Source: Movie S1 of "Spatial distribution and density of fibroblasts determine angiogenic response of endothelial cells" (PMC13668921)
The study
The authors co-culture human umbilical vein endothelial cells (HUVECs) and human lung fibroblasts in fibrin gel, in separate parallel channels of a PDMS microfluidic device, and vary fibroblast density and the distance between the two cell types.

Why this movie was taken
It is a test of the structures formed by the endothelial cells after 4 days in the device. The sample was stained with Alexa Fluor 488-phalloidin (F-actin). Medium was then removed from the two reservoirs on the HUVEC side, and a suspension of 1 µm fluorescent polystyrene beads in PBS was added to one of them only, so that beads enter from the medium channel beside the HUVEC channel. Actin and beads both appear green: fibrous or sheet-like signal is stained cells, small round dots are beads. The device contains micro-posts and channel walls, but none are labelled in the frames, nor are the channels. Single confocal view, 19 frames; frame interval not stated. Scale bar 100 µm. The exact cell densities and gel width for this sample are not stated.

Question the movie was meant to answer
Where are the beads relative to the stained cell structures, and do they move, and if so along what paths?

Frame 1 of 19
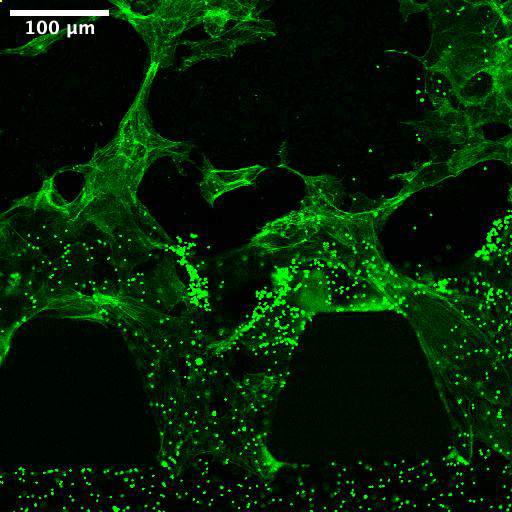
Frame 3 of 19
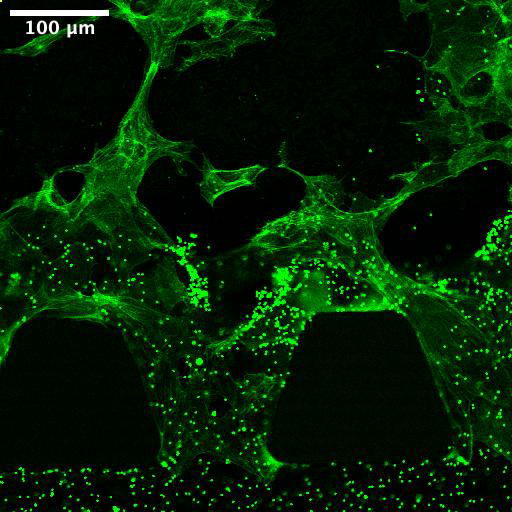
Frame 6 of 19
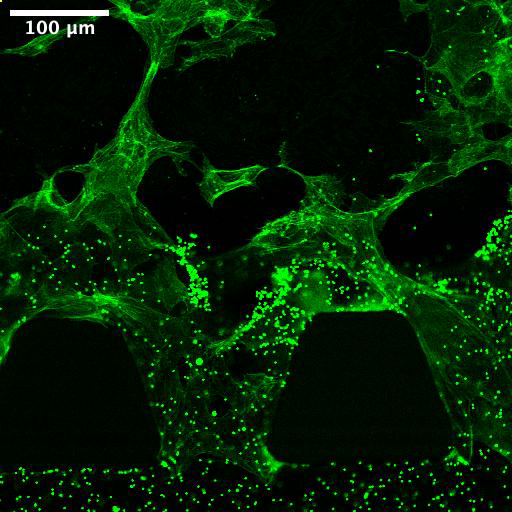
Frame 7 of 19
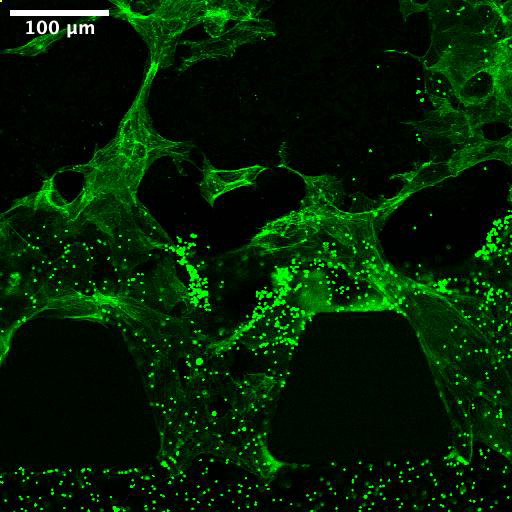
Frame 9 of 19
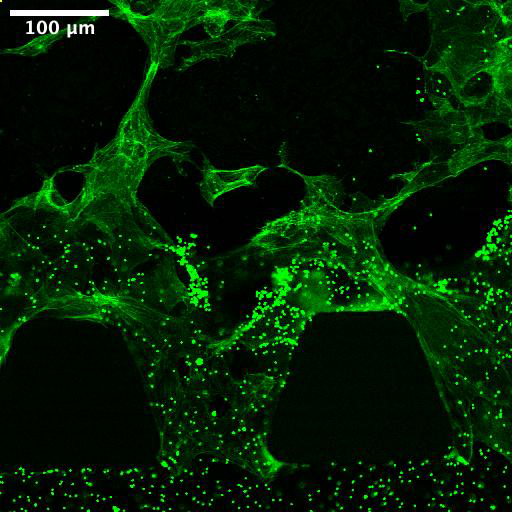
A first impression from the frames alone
Slow creep behind both posts may be a bypass current that leaves the channel through one gap and returns through the next. Seen: a minority of beads behind each post creep about 5-16 µm over the run, all in the channel's downstream direction. The few displaced beads inside the gap share no direction, and channel beads bow into the gap mouth and out again. Established: a pressure drop along a channel drives a parallel flow through any permeable space linking successive side openings. Inference: the endothelial side may act as a leaky bypass around each post. Fluid leaving one bypass and entering the next would share the gap, which could explain its mixed directions. Beads could then reach the tissue without any lumen through the network, so bead entry alone would be a poor test of perfusion. Inflow and outflow through the gaps were not seen directly.

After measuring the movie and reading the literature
Beads drift downstream behind posts, bypass unproven
In one view of a chip meant to show flow through lab-grown blood vessels, all 22 steadily tracked free beads behind two posts drift the same way as the stream in the neighbouring channel, but no loop of fluid through the gaps between posts could be shown.

What could not be tested comes first. The cause needs a reversed or absent head, and depth imaging; there is one movie, one plane and no frame interval. The one bypass test available, opposite flows on the two sides of the centre gap, was not significant (p=0.39).

The movie asks whether beads in the medium channel travel through fixed, actin-stained endothelial structures. The first reader saw slow creep behind two posts and proposed a current that leaves the channel by one gap and returns by the next.

The creep is real. Actin does not shift and most beads are stuck. With still signal removed and beads picked by mobility, 22 of 22 followed for at least 12 frames behind the posts drift downstream by 1-14 um, against 14 of 29 in the gaps. Other tracker settings give 19/19 to 21/24, other outlines agree, and reversing the frames flips the result. Correlation without tracking agrees. Some measurements are weaker: without removing still signal the bias was not significant, short tracks include leftward beads, and the sign agreement between halves of the run reaches only p=0.11. The beads share two pockets, so they are not fully independent.

One correction: at the gap mouth 6 of 6 beads do share a direction, rising at one end and falling at the other, as expected when the channel stream bows in and out of the same gap.

A fixed sample cannot push beads and Brownian motion has no direction, so flow behind the posts is the sensible inference. Both reservoirs feed one medium channel, so a head along it should drive some parallel seepage. The loop is not shown: only two tracks turn round post shoulders, beads behind the centre gap barely advance (4 of 7 downstream), and a simple flow model predicts more mid-gap motion than seen.

Lumens are not excluded. Actin arches border both spaces, so the flow may run in endothelial passages lying along the channel. Beyond them the network holds at most 2 mobile beads; its perfusion is untested here rather than disproved, and this view alone does not show transport through it.

The authors state that paths lie in lumens with trace leakage. Fig. 1e could not be opened and may plot these tracks. Flow outside vessels is already modelled (PMC12821219), and stricter tests exist (PMC8876009). What remains is one unreplicated example and a modest caution about a bead assay whose head runs along the side channel.

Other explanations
(1) Endothelial lumens behind the posts carry the flow, as the authors say: 0.35, compatible with parallel flow. For: actin arches border both spaces. Against: no cross-section shows a lumen, and drift is along the channel, not into the network. But the network is untested, not still: it holds 0 to 2 mobile beads in every setting. (2) One continuous parallel stream with little gap exchange: 0.3. Against: 4 of 7 beads, mean 1.5 um, behind the centre gap. (3) Bowing of the channel stream in and out of one mouth: accounts for the mouth (6 of 6 beads), not for behind the posts, since the gap between is near still. (4) Flow over or under the gel at glass or roof: one plane, untestable, 0.15. (5) Brownian motion: rejected behind posts (22 of 22); would explain much of the upper gap, though dy there keeps a weak persistence (r=0.49, p=0.045). (6) Stage drift, contraction, compression: rejected.

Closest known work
Nearest: PMC12821219 (opened at passages), a 3D model of engineered networks including flow outside vessels, with ~10 um bead velocities used as check. Same: flow beside vessels in such chips. Differs: passages read give no channel-parallel bead drift behind posts. What is left as new: one observed example of such drift in a bead test, without its cause. PMC8876009 (opened): HUVEC chip, head across the gel, 6 um particles in vessels, some stuck, dextran sections proving lumens; differs in head direction and in lumens being shown. PMC11767722 (opened at passages): interstitial and feedthrough modes; no bead result found. PMC8705798 (opened at passages): ion-current perfusion test. Kim et al. 2013, cited by the source for this device class, not found or opened.

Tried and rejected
Drift, repeated frames, bleaching. Tracking without static subtraction: same direction, not significant. Tracker-setting or box choice as cause: rejected. Left-right exchange in the upper gap: not significant. My own earlier reading that network beads show no net flow: withdrawn, since the 44 'mobile' tracks of a check vanish after static subtraction, leaving 0-2. Flux balance not attempted: too few mobile beads. Darcy model is qualitative. Ten searches found no report of this bypass.

